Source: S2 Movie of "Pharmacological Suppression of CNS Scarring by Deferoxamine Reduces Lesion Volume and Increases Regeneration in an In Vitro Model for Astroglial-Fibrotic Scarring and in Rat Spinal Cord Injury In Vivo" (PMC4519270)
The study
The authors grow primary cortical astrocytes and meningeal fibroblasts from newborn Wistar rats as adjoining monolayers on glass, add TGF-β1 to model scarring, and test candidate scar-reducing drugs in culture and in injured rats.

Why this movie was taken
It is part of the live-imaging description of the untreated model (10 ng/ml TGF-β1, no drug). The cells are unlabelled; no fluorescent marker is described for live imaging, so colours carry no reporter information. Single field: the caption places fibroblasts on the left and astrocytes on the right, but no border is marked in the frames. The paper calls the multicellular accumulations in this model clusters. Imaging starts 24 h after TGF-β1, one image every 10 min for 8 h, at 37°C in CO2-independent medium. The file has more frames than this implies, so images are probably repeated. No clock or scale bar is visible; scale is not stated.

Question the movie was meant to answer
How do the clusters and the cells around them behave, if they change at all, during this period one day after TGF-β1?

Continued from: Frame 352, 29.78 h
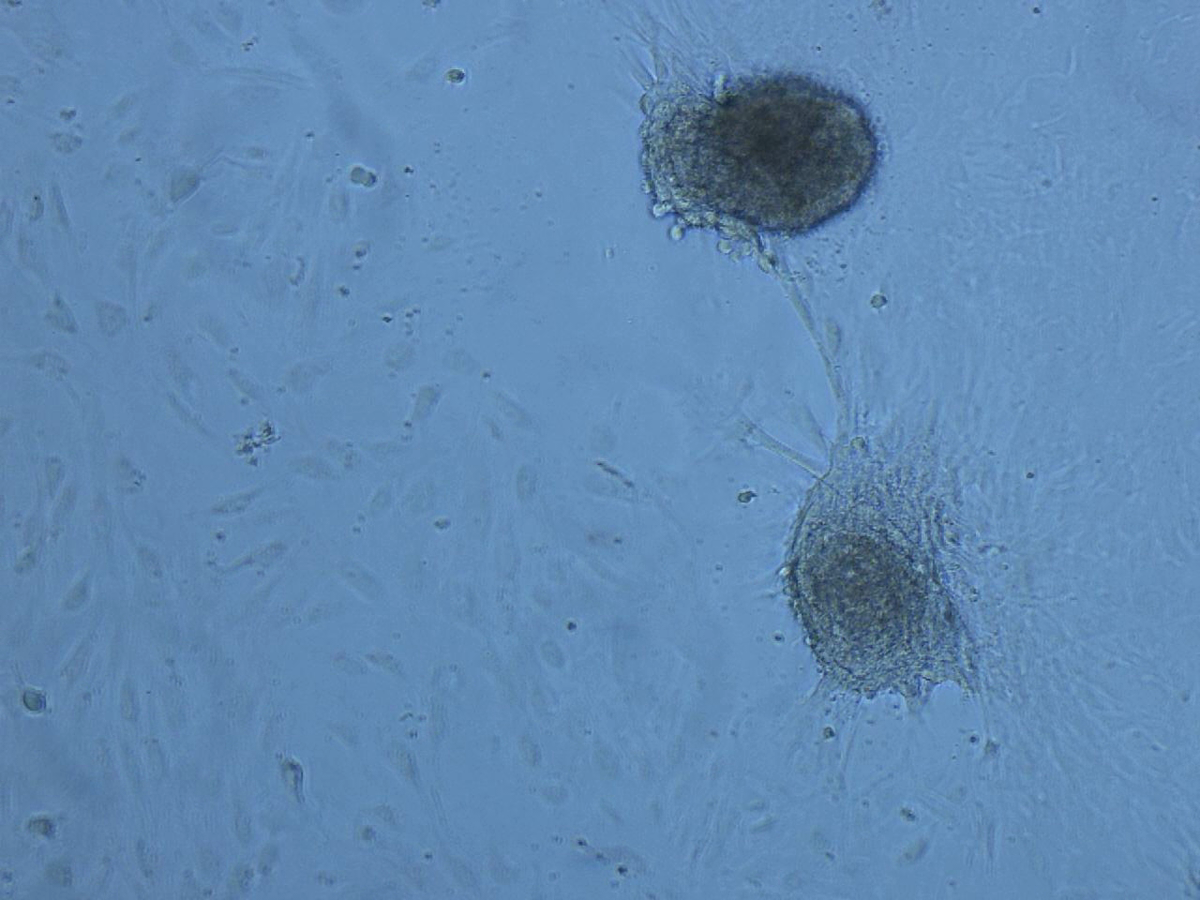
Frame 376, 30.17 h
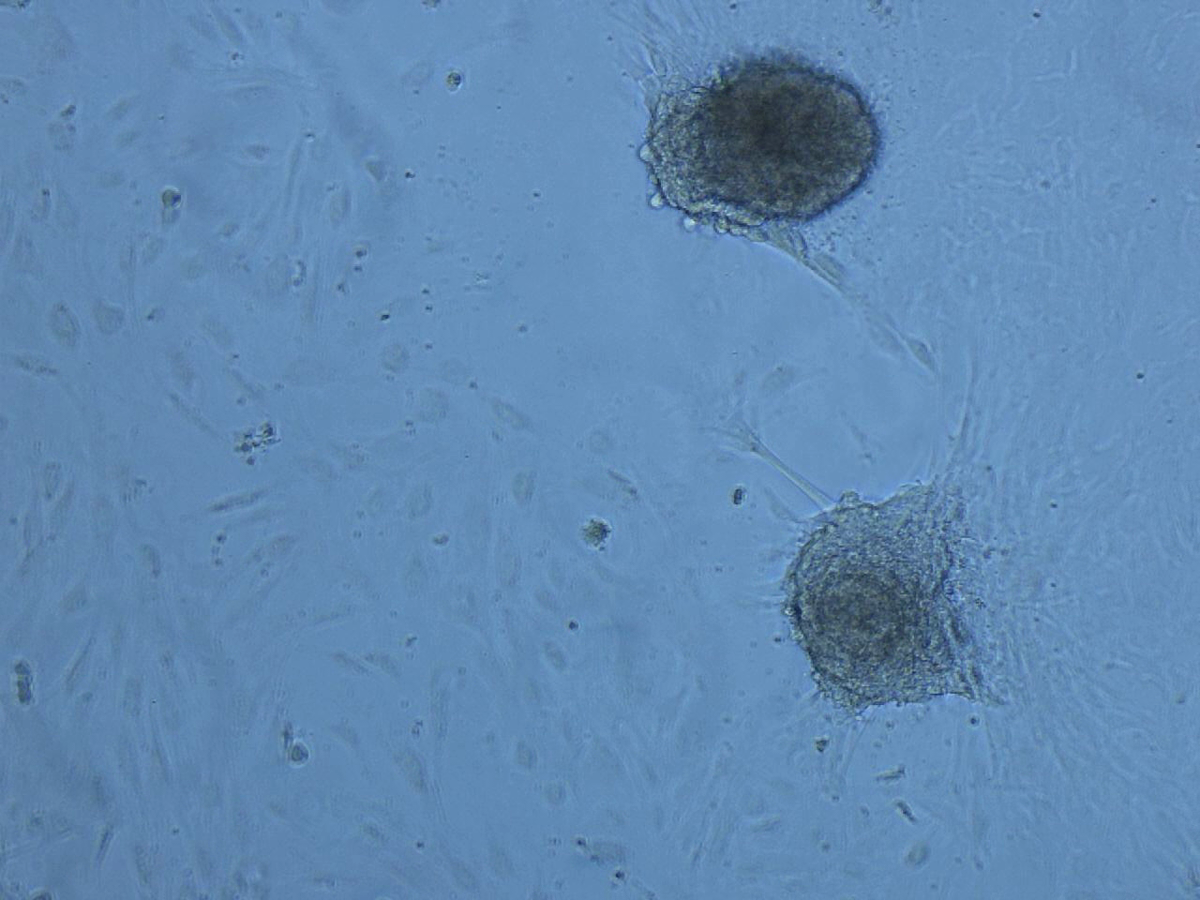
The strand linking the clusters fails, and both masses recoil apart, showing that it was carrying tension between them. It stays taut through 29.91 h. By 29.93 h its cells have swung toward the astrocyte side, leaving one hair-thin thread to a small knob on the lower cluster, and by 30.06 h that thread is gone. The fan's peak then collapses into a low dome and the lower cluster's core shifts away, while the upper cluster shifts slightly the opposite way. The lower cluster's dark core enlarges by nearly a fifth as the fan shortens, so part of the fan is probably being folded into the mass. One fibroblast-side process still holds the lower cluster. The strand's cells now stretch in a smooth arc toward the astrocyte layer, so load has probably passed to anchors there.

The upper cluster's apron becomes more compact and its rounded edge cells less distinct, suggesting that they are being drawn into the mass, though they cannot be followed individually.

Among the fibroblasts, one compact cell is paired by 29.79 h. Another carries a dark bar across its middle at 29.79 h, as a metaphase plate would, becomes two-lobed by 29.93 h and separates by 30.06 h, so mitosis is likely. A granular body appearing between the fibroblasts and the lower cluster at 29.93 h could be a dying cell or debris.

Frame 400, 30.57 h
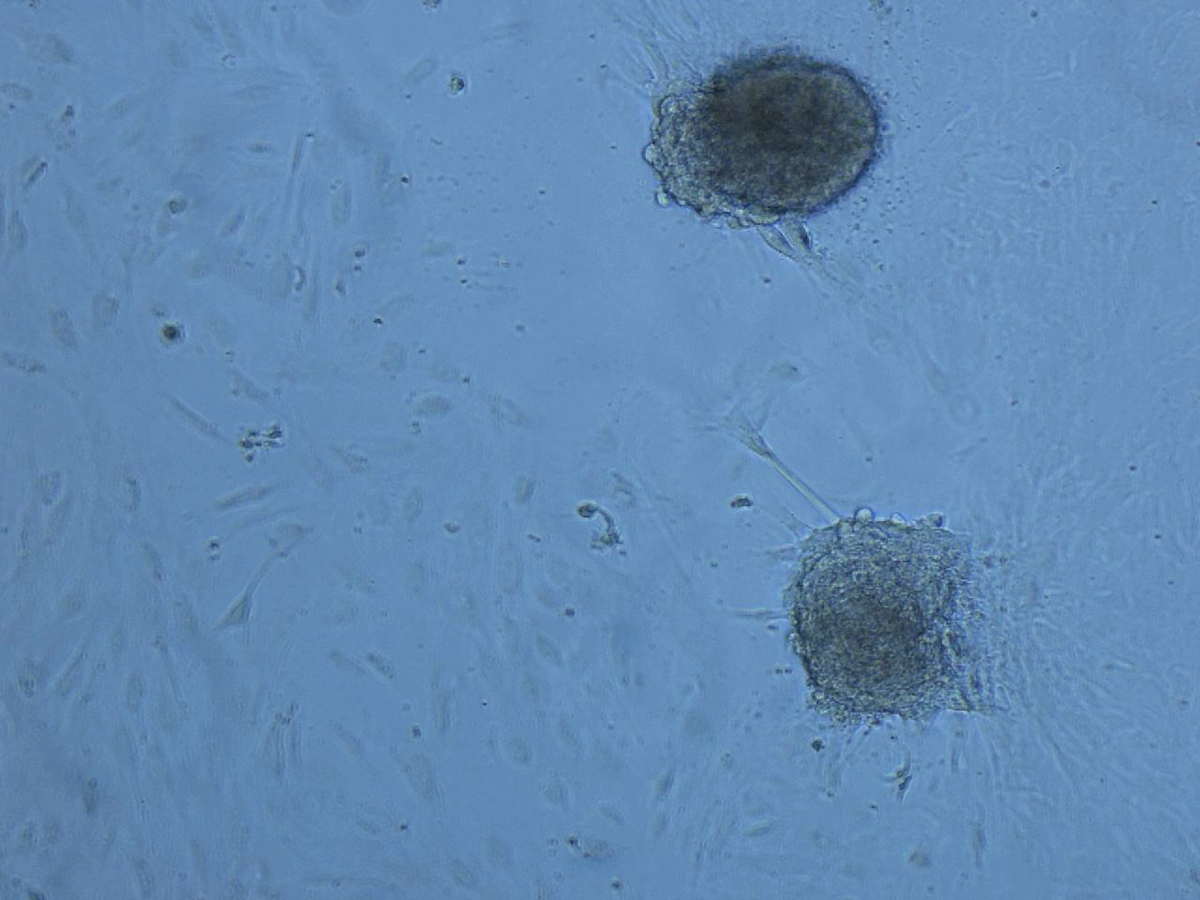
The lower cluster loses its last visible upward pull and rounds up along that edge. After the strand broke, its astrocyte-side corner still ends in a rounded knob with a faint process above it through 30.30 h. By 30.32 h that corner has dropped into a nearly flat margin studded with rounded cells, and the ringed core has become more evenly granular. Contraction has probably drawn the stretched corner into the mass once its anchor failed. The upper part of the fan is gone with it; only a narrow, ridged strip remains along the astrocyte side. That strip and the straighter fibroblast-side tether still anchor the cluster.

The strand's remnant also lets go. It reaches toward the astrocytes through 30.30 h, is fading by 30.45 h, and by 30.50 h its cells lie against the upper cluster. That cluster barely moves, so this remnant probably carried little of its load.

Between the fibroblasts and the lower cluster, the granular body becomes a compact head with an irregular tail by 30.32 h, consistent with a fragmenting, dying cell, though its identity is uncertain. Among the fibroblasts, the paired bodies flatten, while a spindle-shaped cell with a long process becomes distinct by 30.45 h.

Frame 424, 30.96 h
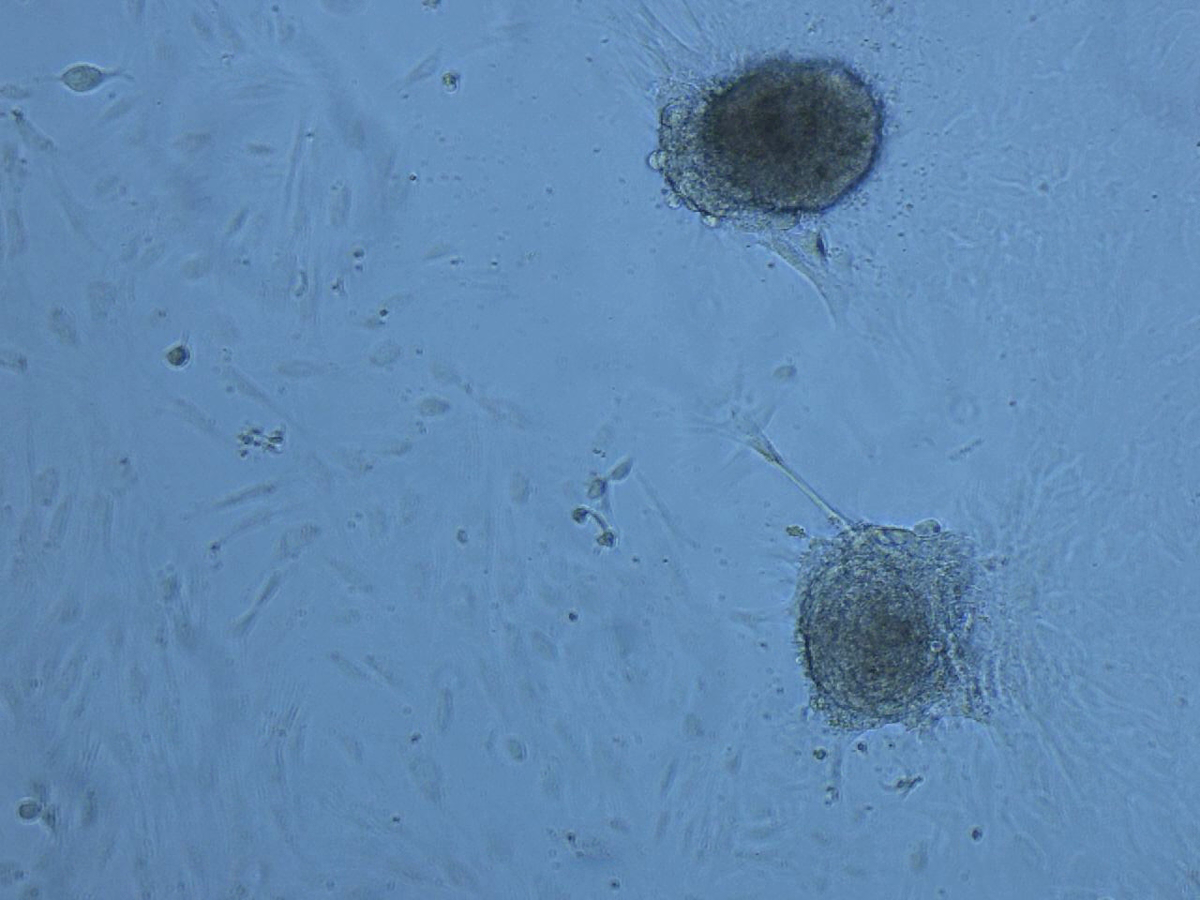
Both clusters have settled into a slower phase after the tethers failed. The lower cluster keeps its branched fibroblast-side tether, still straight and presumably loaded, while shorter processes on that flank become less distinct. Between 30.70 and 30.77 h, rounded cells along its upper margin flatten or merge into a smoother edge, and its core again shows concentric texture, probably from cohesion and contraction tightening the mass. The upper cluster barely shifts, and its apron narrows only slightly.

The strand's remnant cells are regaining a hold: compact against the upper cluster at 30.57 h, they form a longer process with a smooth, concave edge by 30.90 h. The release noted at 30.57 h was therefore not lasting, and these cells have not been clearly absorbed.

Among the fibroblasts, the spindle-shaped cell becomes compact by 30.63 h, two-lobed by 30.77 h, then elongated, suggesting division. Beside the probable dying cell, a rounded cell appears by 30.63 h and becomes two adjoining bodies by 30.90 h, possibly another division.

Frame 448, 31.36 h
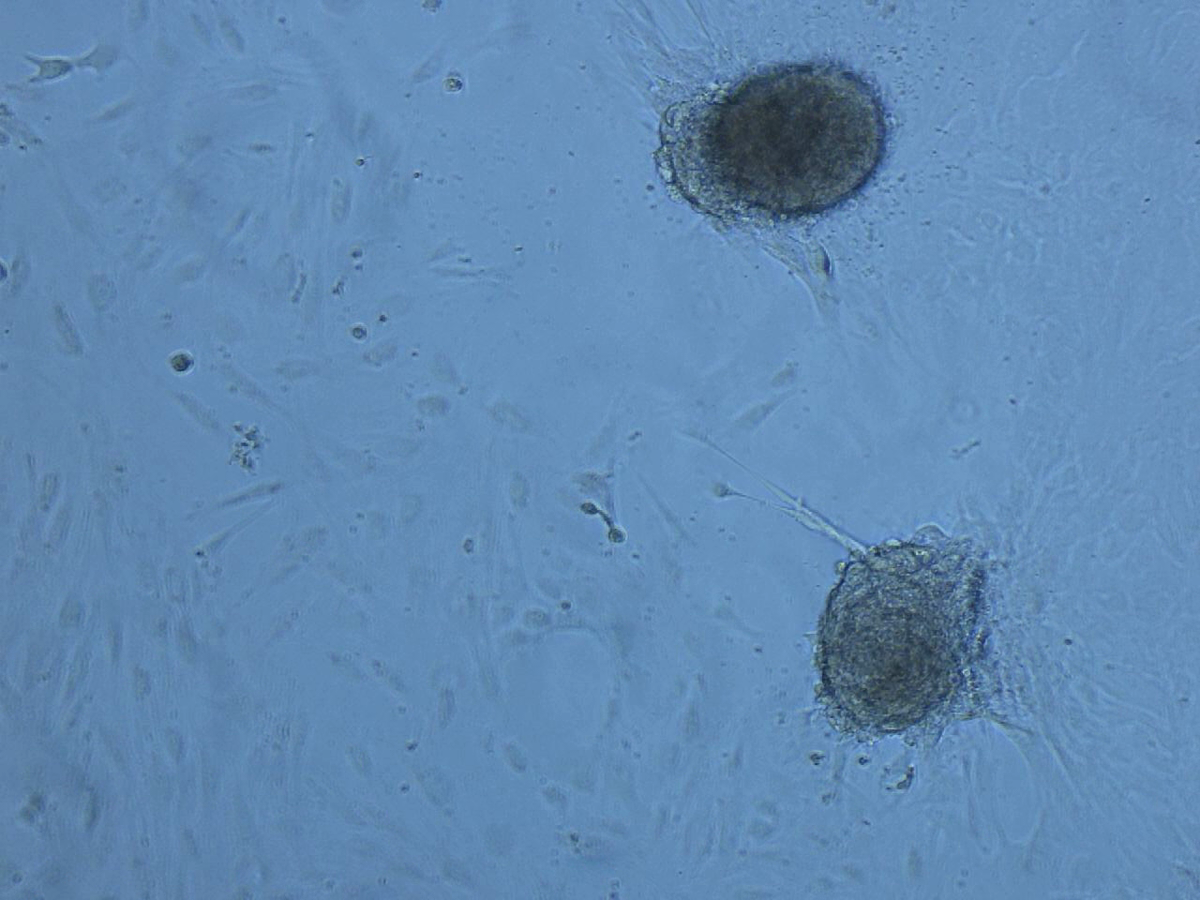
The lower cluster pulls the layer around it open, then slips toward the astrocyte side. By 31.16 h rounded gaps appear in the thin cell layer on its fibroblast side and below its fan, where a process now runs from the cluster's corner along a curved rim. By 31.29 h its fibroblast-side margin has moved inward while nearby debris stays put. Its astrocyte-side margin moves less and becomes a steeper, darker fold, so it also narrows slightly. The torn layer probably gave less support, leaving the remaining adhesions to fail.

The loaded tether only partly gives way: it separates into two strands, one thin and extended, the other ending in a small knob, as a retracting process would.

The upper cluster barely moves, and its remnant cells shorten slightly, so their regained hold may be weak.

Among the fibroblasts, an oval cell becomes adjoining bodies by 31.16 h, then two spread, touching cells, strongly suggesting division. The paired bodies beside the probable dying cell flatten, supporting the earlier division reading.

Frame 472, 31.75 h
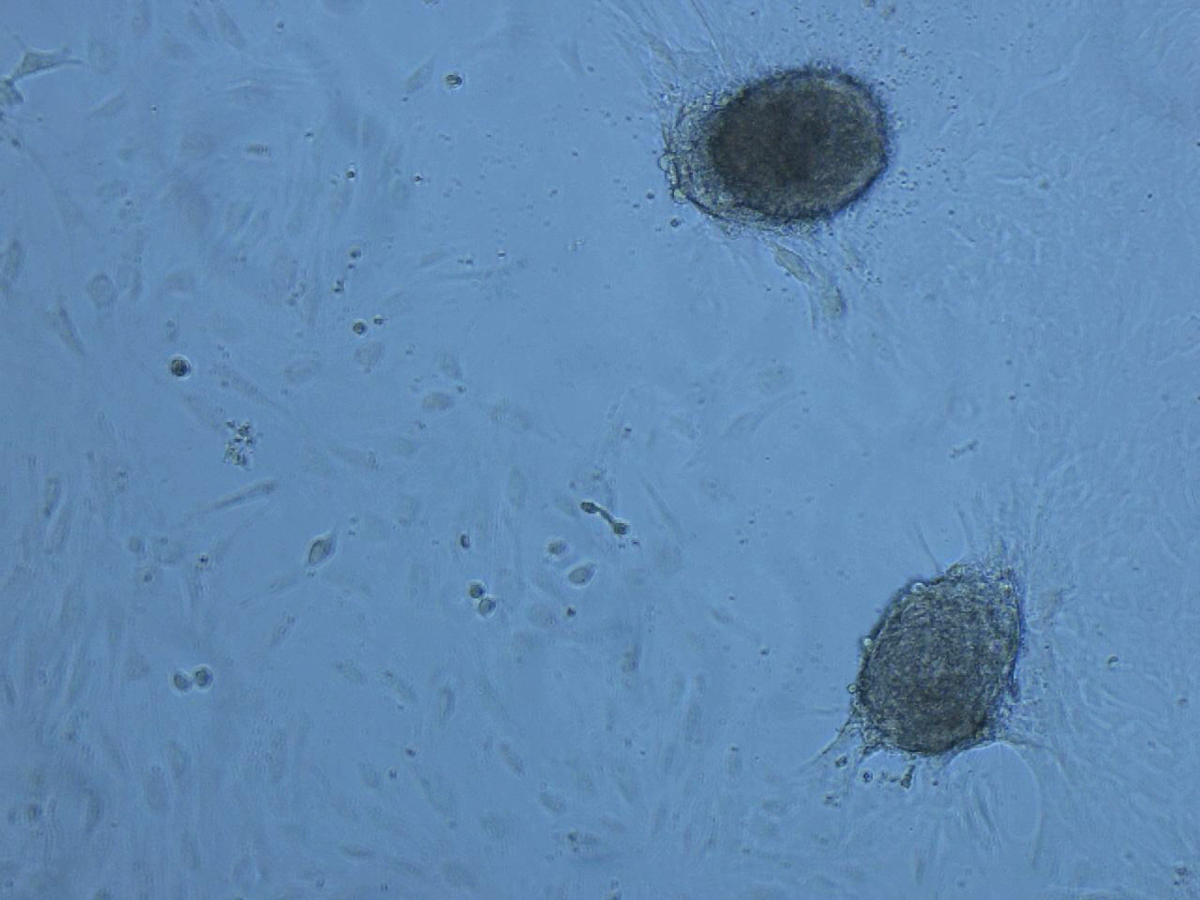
The lower cluster loses its last long fibroblast-side tether and recoils toward the astrocyte side, folding in what was left of its fan. By 31.42 h both strands are gone and the mass has jumped by a noticeable fraction of its width, while nearby debris stays put. It then moves only slightly, so stored tension was released rather than the cluster crawling. The ridged strip along its astrocyte side has become a sharp, dark margin against the thin astrocyte-side layer, and the textured area of cluster and fan shrinks by about a sixth in this step. Cells that lay spread in the fan have therefore probably joined the compact mass. Its former dome is now a teardrop whose tip points toward fine processes radiating into that layer, probably the adhesions that still hold. Load seems to be passing to new anchors: a splayed process at its lower fibroblast-side corner sharpens from 31.56 h, and fine processes stand out above the tip.

The upper cluster stays nearly still, its apron slightly narrower. Its remnant cells look flatter and broader by 31.69 h, which suggests respreading rather than absorption.

Among the fibroblasts, a cell rounded at 31.42 h becomes two equal, touching bodies by 31.69 h, strongly suggesting division. Nearer the cluster, a compact cell also gives way to paired bodies, probably another division.

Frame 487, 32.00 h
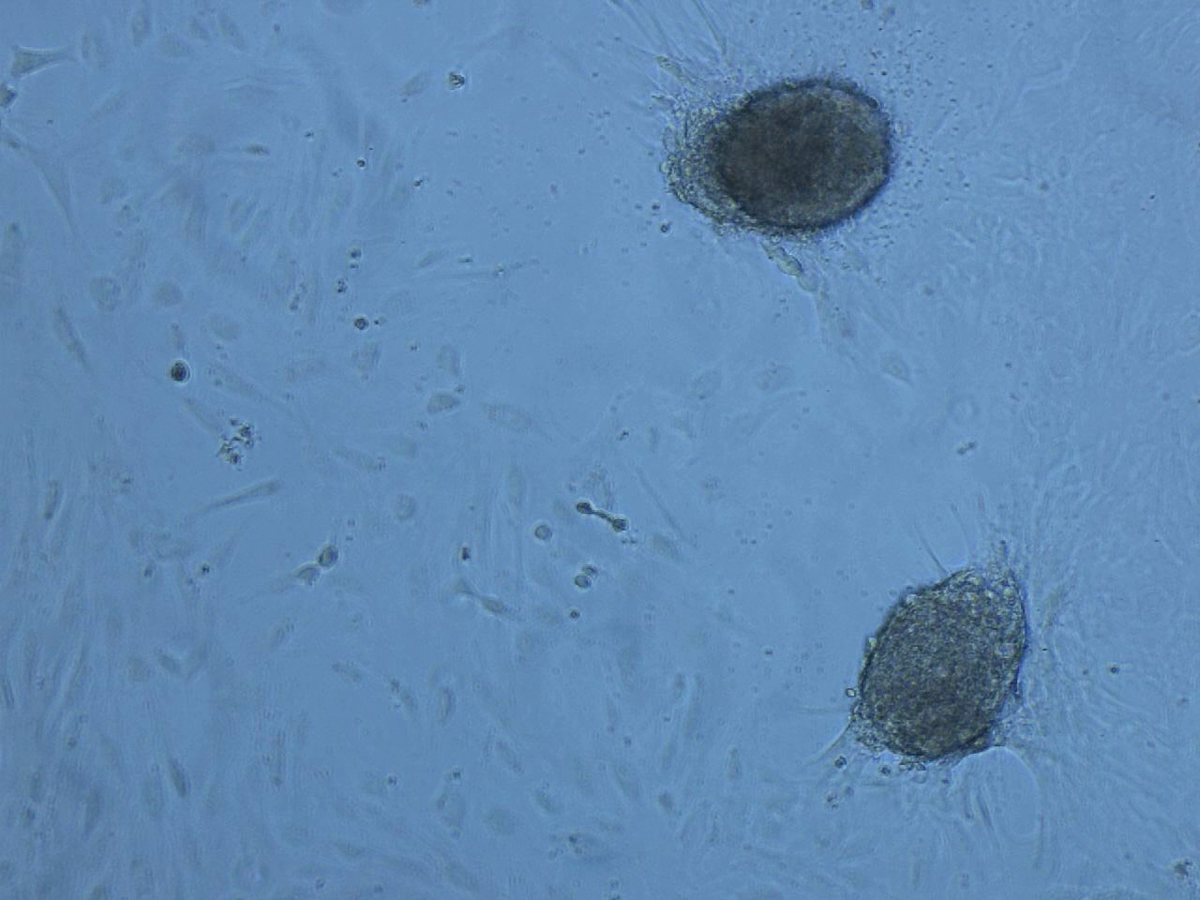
The upper cluster creeps a short way toward the lower one, gaining on the remnant cells below it. By 31.92 h the nearest of these has changed from a smooth spindle into short, beaded bodies close to the cluster margin, while the farther one stays thin and spread. Partial retraction under load would explain this, but absorption is not shown. The lower cluster stays almost still, its tip and a fine process above it sharper, as expected if its astrocyte-side anchors are taking up load after the recoil.

Fibroblast-side cells keep dividing, probably: a spindle cell becomes adjoining bodies by 31.80 h that then begin to separate and spread, and an oval cell nearer the cluster rounds up, then pairs by 31.92 h. Two earlier pairs flatten or elongate.

So at 32 h the clusters are still mechanically active. They have repeatedly loaded and broken tethers without fusing. Gains have come from the attached layer rather than from single cells migrating in: the upper cluster's apron at 29.58 h and, more clearly, the lower cluster's fan, which has been drawn into the mass.

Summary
Under TGF-β1, cells in this fibroblast–astrocyte culture hold together as two thick clusters suspended among adhesions, processes and a thin cell layer. Actomyosin contraction probably loads these attachments until some fail, and the cluster recoils toward the anchors that remain. The upper cluster, already compact at 24.00 h, slips at about 25.05 (as the layer on its fibroblast side tears), 25.8–26.0, 26.9, 28.7 and, most strongly, 29.53 h, when it moves most of its own width and probably drags part of the surrounding layer with it. The layer between the clusters tears at 25.45 h beside the upper one, and at 26.63 and 27.42 h beside the lower one. The lower cluster begins flat, with a broad aligned fan on its astrocyte side. Its fibroblast-side hold fails at 28.08 h, the strand linking the clusters breaks at 29.93–30.06 h, and the fan is drawn in from then until the last long fibroblast-side tether goes at 31.37 h. It is then a dense teardrop: its dark core has nearly tripled in area since 25.58 h while the textured area of cluster and fan has shrunk by over 40%. By 32.00 h both clusters lie well toward the astrocyte side, separate and still partly anchored. Meanwhile, at least a dozen fibroblast-side cells round, pair and respread, probably dividing.

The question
The movie answers this partly. It shows clearly that clusters one day after TGF-β1 are not static. Both move as whole masses between 24.00 and 32.00 h, and the lower one rounds and compacts, as 27.95, 30.17 and 32.00 h show. The upper one mainly moves and deforms. Surrounding cells stretch, tear, retract, respread and probably divide. Contraction is the best explanation for the sudden recoils, but force was not measured. No single cell is seen migrating in; growth comes from folding in the attached layer, probably at the apron at 29.53 h and more clearly in the lower cluster's fan. The clusters do not fuse. The movie cannot show which cell type does the pulling, though the paper's earlier movie is captioned as fibroblast-layer reorganisation, and in a similar coculture clusters had fibroblasts inside and astrocytes around them (PMC3375417). Nor can it show whether TGF-β1 is required without an untreated control, or how typical these two clusters are. The file holds 61 distinct images; at the stated 10 min apart they would span 10 h, so the hour labels and any rates are approximate.

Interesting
1. Both clusters end up nearer the astrocyte side. Astrocyte-side anchorage may be stronger, or fibroblast-side adhesions may fail first. The displacement is clear; the cause is a guess, and two clusters could share a direction by chance. In the paper's earlier movie, starting 10 h after TGF-β1, the clusters contract without a common shift toward the astrocytes, which argues against a general rule. Many fields, labelled cell types and traction-force microscopy on soft gels would test it.

2. Clusters advance by holding, then slipping, often as a tether or the surrounding layer gives way (25.05, 26.90, 29.53, 31.37 h). Adhesion failure may therefore set the pace of contraction. I am fairly confident of the pattern, less so of the mechanism. Laser-cutting single tethers should trigger recoil; blebbistatin or ROCK inhibition should reduce it. Faster imaging with labelled paxillin and actin would show which end fails.

3. Fibroblast-side cells probably divide often while the clusters compact (29.79, 31.16 and 31.69 h are the best examples; one rounded cell at 29.79 h shows what looks like a metaphase plate). TGF-β1 is reported to enhance fibroblast proliferation in such cocultures (PMC3375417), and proliferation could replenish the layer as it is torn. Division is likely, its link to clustering speculative. Histone-labelled, lineage-marked cells, counted with and without TGF-β1 and with division blocked, would test this.

